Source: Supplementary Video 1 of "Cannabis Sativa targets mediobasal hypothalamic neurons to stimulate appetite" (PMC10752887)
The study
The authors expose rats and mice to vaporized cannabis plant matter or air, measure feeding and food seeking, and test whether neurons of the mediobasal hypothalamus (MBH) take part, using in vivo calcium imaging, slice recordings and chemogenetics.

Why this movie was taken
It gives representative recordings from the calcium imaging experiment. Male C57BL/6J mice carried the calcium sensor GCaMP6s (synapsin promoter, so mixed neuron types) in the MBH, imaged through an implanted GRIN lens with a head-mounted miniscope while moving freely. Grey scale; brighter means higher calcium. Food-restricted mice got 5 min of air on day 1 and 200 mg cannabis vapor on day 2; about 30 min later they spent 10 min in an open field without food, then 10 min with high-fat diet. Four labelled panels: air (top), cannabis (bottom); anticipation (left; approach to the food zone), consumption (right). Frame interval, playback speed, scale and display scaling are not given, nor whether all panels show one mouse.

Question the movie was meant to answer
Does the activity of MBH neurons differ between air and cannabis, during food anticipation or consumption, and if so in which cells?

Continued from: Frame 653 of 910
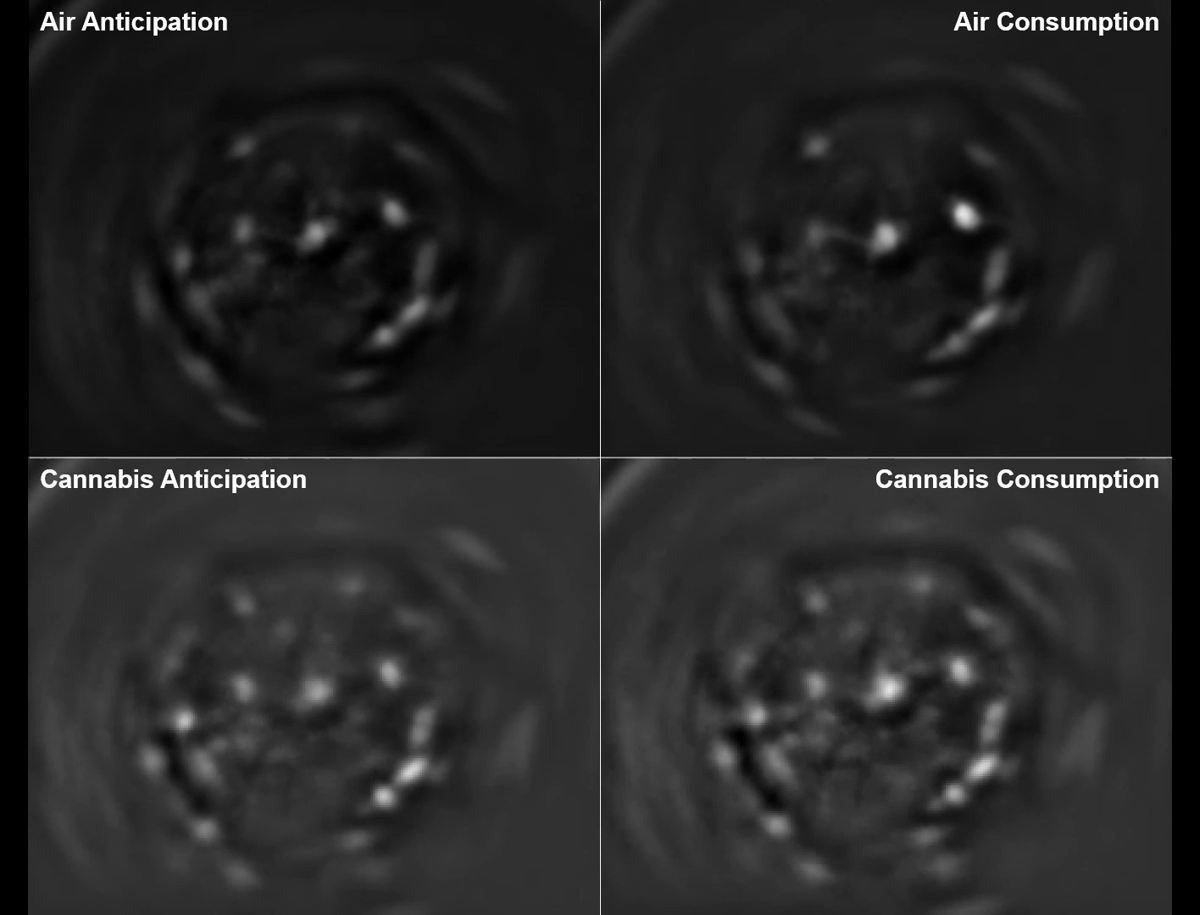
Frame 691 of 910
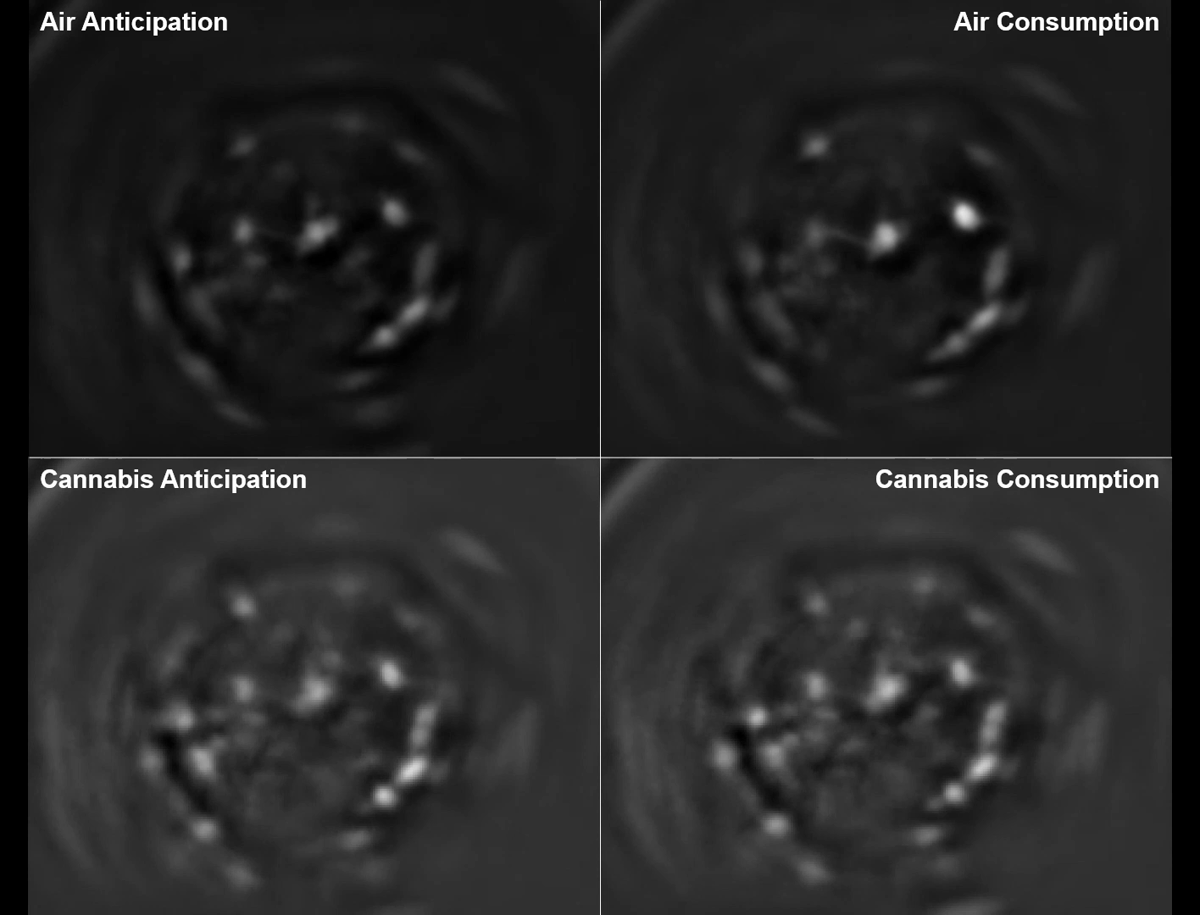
Under cannabis, the central hypothalamic neuron loses part of its calcium during consumption. It is brightest at the start, fades by the middle of the interval and stays lower, while the flank chain holds. The neuron beside the centre reaches its low near frame 665 and then partly recovers. Reduced drive to the central cell, or inhibition of it, would fit, and its recent gain now looks like a passing bout. The inner dimmer-flank cell becomes more compact again.

During cannabis anticipation, that inner flank cell, an upper-rim cell and the neuron beside the centre brighten, mostly late, as the uppermost dimmer-flank cell gives up its recent gain. Opposite changes in nearby cells favour cell-specific firing, but dark surrounds and texture sharpen at the end, so focus may inflate the gains.

Under air anticipation, the neuron beside the centre dips mid-interval and largely recovers, another reversible pause without the drug. During air consumption, most cells are unchanged, but a faint neuron just outside the chain brightens briefly near frame 665. It sits where the outer neuron fired during cannabis anticipation, so it is probably the same cell, weakly active here.

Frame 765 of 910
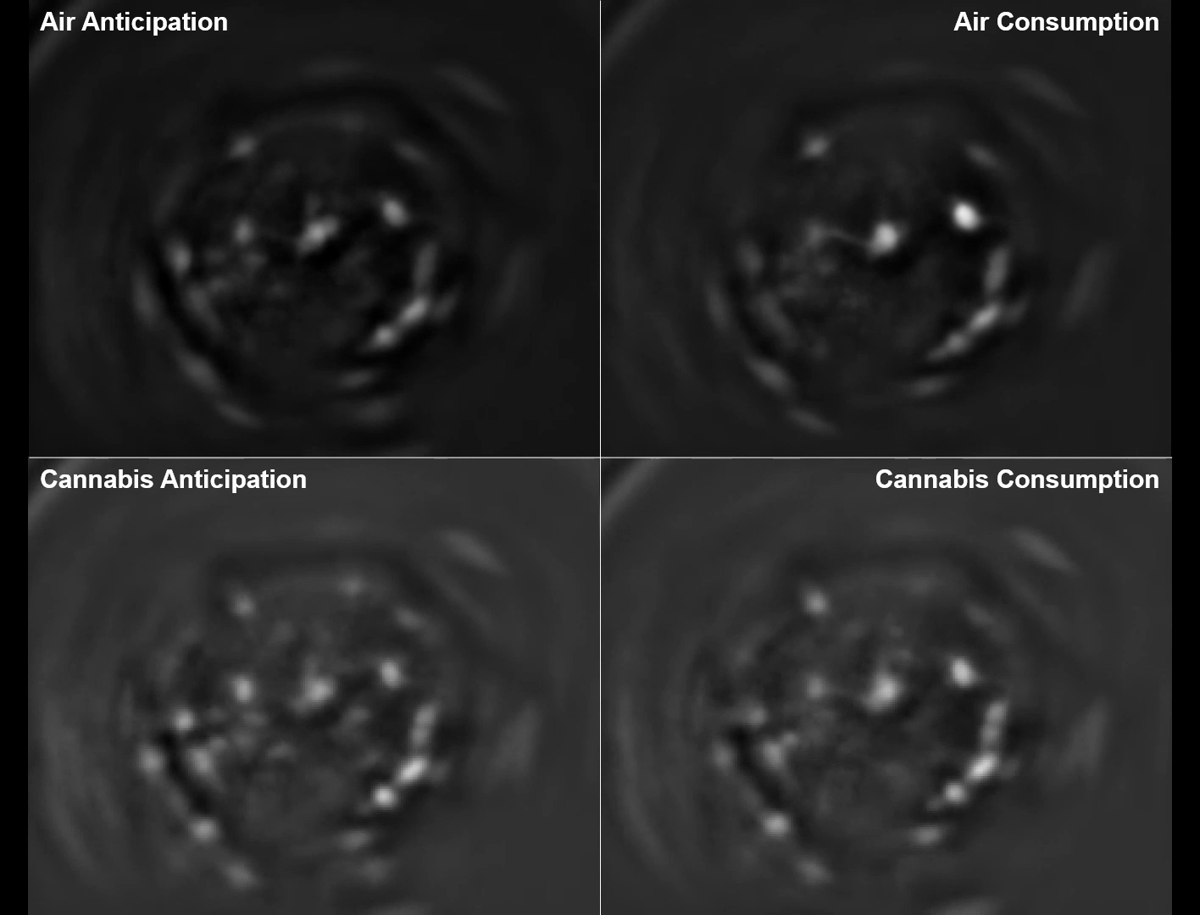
Under cannabis, part of the hypothalamic population drops its calcium abruptly during consumption, between about frames 720 and 750. The uppermost and outer dimmer-flank cells, the mid-rim cell, the cell on the central neuron's other side and the central neuron dim almost together. The flank cells stay low, the central neuron partly recovers, and the neuron beside the centre dips and recovers as well. Another rim cell ends brighter. Much of this set had risen together earlier, so shared drive ending is plausible. Surrounding contrast softens at the same moment, so refocusing remains a rival, although the brighter rim cell argues against simple uniform blur.

During cannabis anticipation, the neuron beside the centre loses calcium until about frame 750, while the cell on the central neuron's other side and the mid-rim cell end brighter, the opposite of their change during consumption. Small cells between the centre and either flank also emerge at different times, perhaps newly active or better focused.

During air consumption, the faint neuron outside the chain brightens again, more strongly, peaking near frame 707 and decaying slowly to baseline: a second transient that shows this cell can fire without the drug. Under air anticipation, the neuron beside the centre and the cell on the central neuron's other side both dip and recover.

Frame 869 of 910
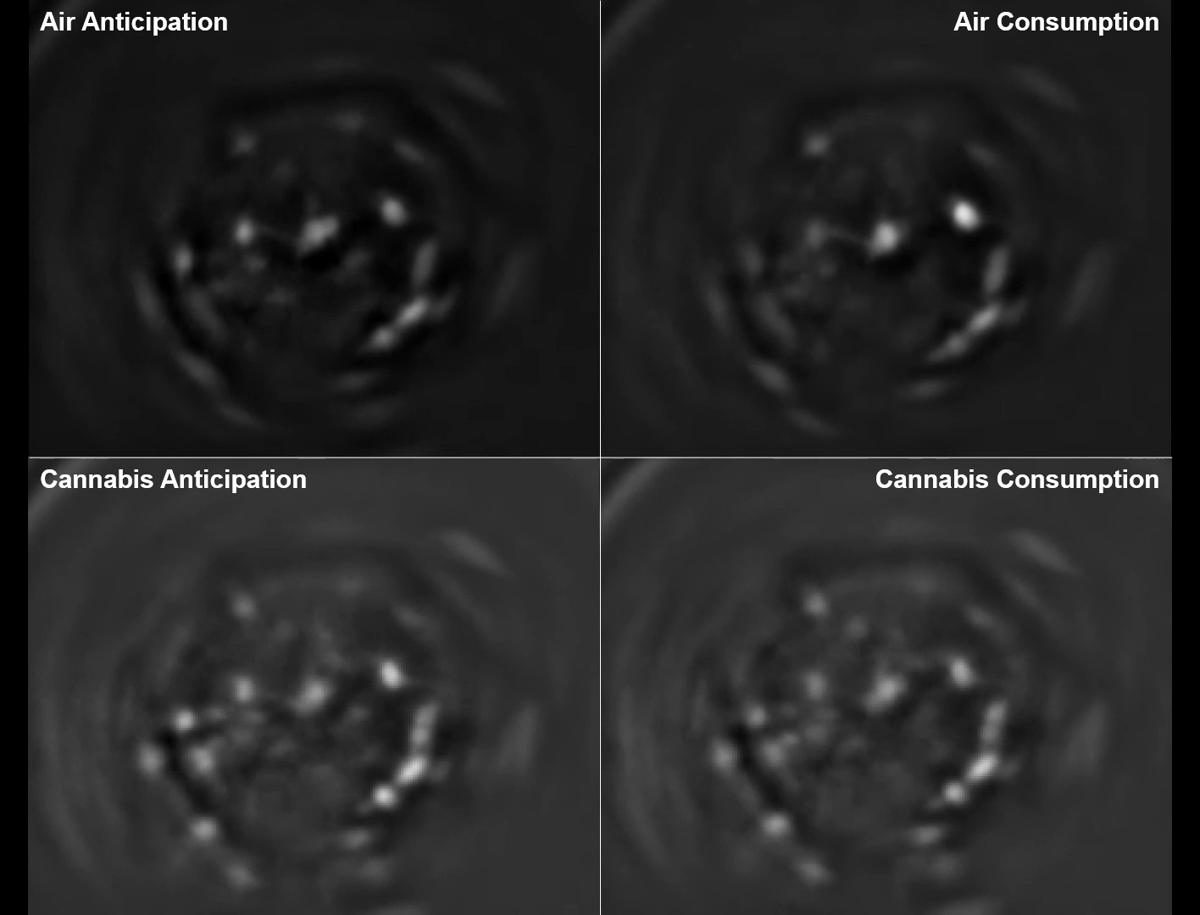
Under cannabis, two neighbouring hypothalamic neurons rise and fall during consumption. The central neuron and the cell beside it both gain calcium to about frames 820–835, then dim and end low, while most of the flank chain stays bright and the uppermost and outer dimmer-flank cells gain late. Reduced excitation or new inhibition of the pair is likelier than uniform blur. In several earlier stretches these two changed separately, so they are not a fixed functional pair.

During cannabis anticipation, the neuron beside the centre gains nearly a third by about frame 805 and mostly holds it, the uppermost dimmer-flank cell brightens, and the mid-rim cell weakens. The inner dimmer-flank cell becomes more compact late, which could be firing or focus.

Under air anticipation, several cells dip and recover together: the neuron beside the centre, the cell on the central neuron's other side and the uppermost dimmer-flank cell lose about a quarter of their brightness by frame 833, then return, with the other-side cell ending well above its start as an upper-rim cell fades. A shared dip and recovery of this size without the drug could reflect common input or pooled background. Air consumption remains essentially stable.

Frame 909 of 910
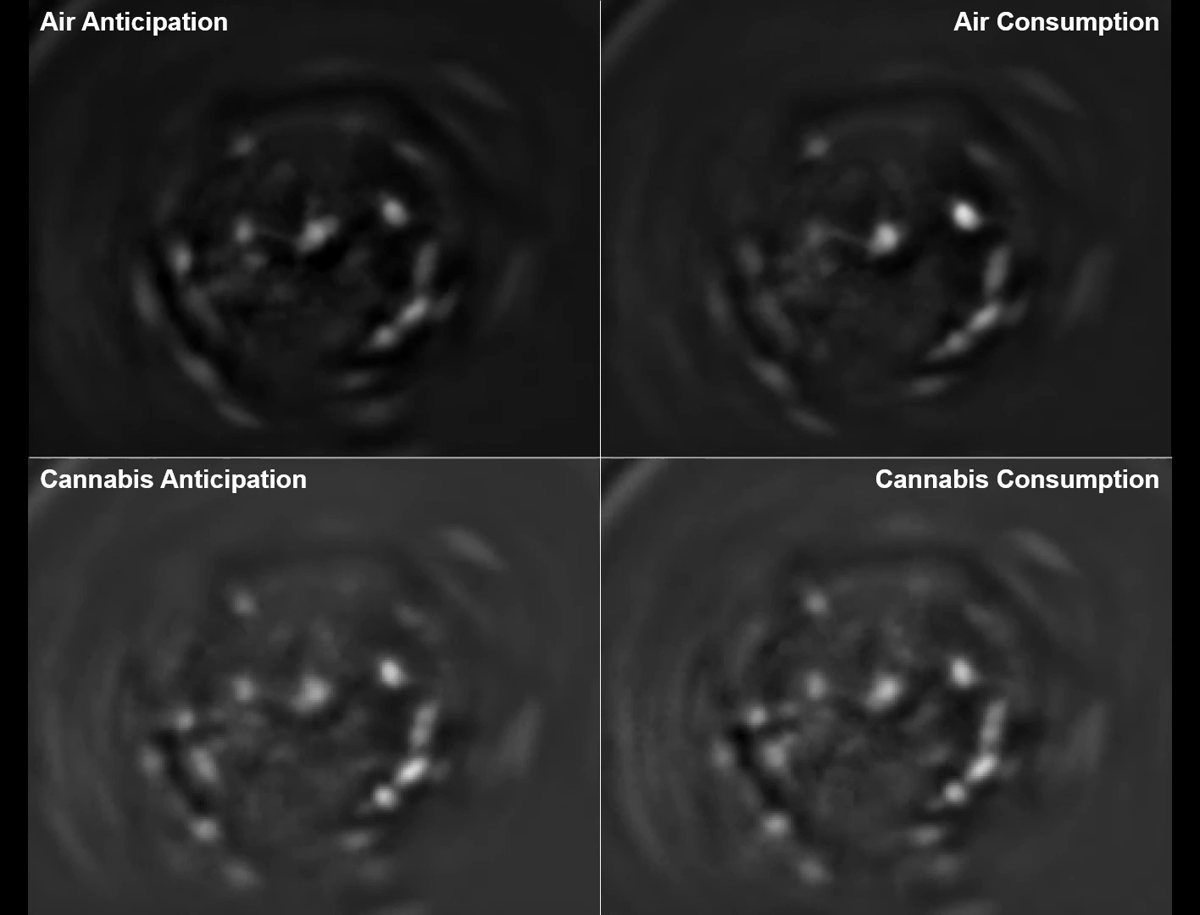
Under cannabis, the uppermost dimmer-flank hypothalamic neuron ends the movie moving in opposite directions in the two recordings. During anticipation it loses about a quarter of its brightness, with its outer neighbour, while the chain stays bright and the central neuron is slightly brighter. Waning excitatory drive could explain this, though the inner flank cell alternates between compact and spread, so focus may contribute. During consumption, the uppermost cell, the central neuron, the neuron beside it and the second chain cell regain signal, making the last drop of the central pair another reversible pause, although sharper texture may inflate the recovery. The outer flank cell fades in both recordings.

Under air anticipation, the cell on the central neuron's other side loses part of its recent gain and the neuron beside the centre brightens slightly. Air consumption stays stable.

Across the movie, rim, inner and outer dimmer-flank and small cells fluctuate more during cannabis consumption than during air consumption, consistent with altered network activity. The central cell and its two neighbours do not clearly do so, since air consumption held large early swings. Day, focus, scaling and background also differ, so these recordings alone cannot establish a drug effect or identify the responding cell types.

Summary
Mediobasal hypothalamic neurons integrate hunger and food signals, and GCaMP6s reports their firing through calcium entry. In other work, AgRP neurons there promote feeding and slow, without falling silent, when food arrives, while putative POMC neurons do the opposite (PMC4498165); THC acts on CB1 receptors, often presynaptic, to reduce GABA or glutamate release. Neither cell types nor receptors are visible here. Frame interval is unknown, so times are frame numbers.

A recurring set of neurons, probably from one mouse, was visible throughout. Most of the bright flank chain stayed nearly constant, but its second cell rose and fell with the neuron beside the centre in all four recordings. That neuron changed everywhere. During air consumption it dimmed by 43, recovered by 183, fell by about a third from its peak to a low near 315 and recovered by 397. During cannabis anticipation it surged to a peak near 147, alongside an outer neuron's bout (about 91–233). During cannabis consumption it fell by 147, recovered by 233 and was high again near 580. A second set, the uppermost and outer dimmer-flank cells, the mid-rim cell and the cell on the central neuron's other side, also varied together in every recording. I saw no lasting population-wide switch.

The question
The movie answers this partly. During consumption, the inner and outer dimmer-flank cells, mid-rim cell and some small central cells fluctuate more under cannabis than air, about twofold for the flank cells, and the second set swings repeatedly under cannabis (peaks near 123, 267, 321, 465 and 699) but makes one large, slow swing under air (peak near 250). The central neuron and its two neighbours do not clearly fluctuate more. During anticipation, most cells fluctuate by similar amounts on the two days. The clearest cannabis event is the outer neuron's bout, but probably the same cell fires weakly during air consumption (near 665 and 707), so it is not unique to cannabis. Relative to the chain, the neuron beside the centre is much brighter during air consumption than air anticipation, a difference nearly absent under cannabis. The movie cannot establish a drug effect or name the responding types, because day, focus, display scaling and background also differ, behaviour is not shown and no replicate is identified.

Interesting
1. The neuron beside the centre and the second chain cell vary together in all four recordings (correlation 0.77–0.95), although they are separate cells. They may share synaptic input. Confidence is high for the co-variation, low for its cause. Align traces with food approach and bites over repeated, order-balanced sessions, then type both cells by post hoc staining.

2. The flank and rim set also varies together under air and cannabis (mean pairwise correlation 0.65–0.88), and during cannabis consumption it tends to move opposite to the neuron beside the centre (correlation −0.5; 183–269, 475–511, 615–653), though both fell together near 290 and 430. Opposing inputs or inhibition between sets could do this. Confidence is moderate for the pattern, low for its cause, because pooled background and focus also vary. Test with a calcium-independent reference fluorophore, neuropil correction and local CB1 blockade.

3. A thin process seems to link the central neuron to the cell on its other side, clearest under air (consumption frames 1, 183, 397) and faint under cannabis. It could be a neurite of either cell or a passing fibre, and its weakening may only reflect focal depth. Confidence is low, and it does not show a synapse. Test with sparse labelling, two-photon z-stacks across days and paired slice recordings from neighbouring cells.

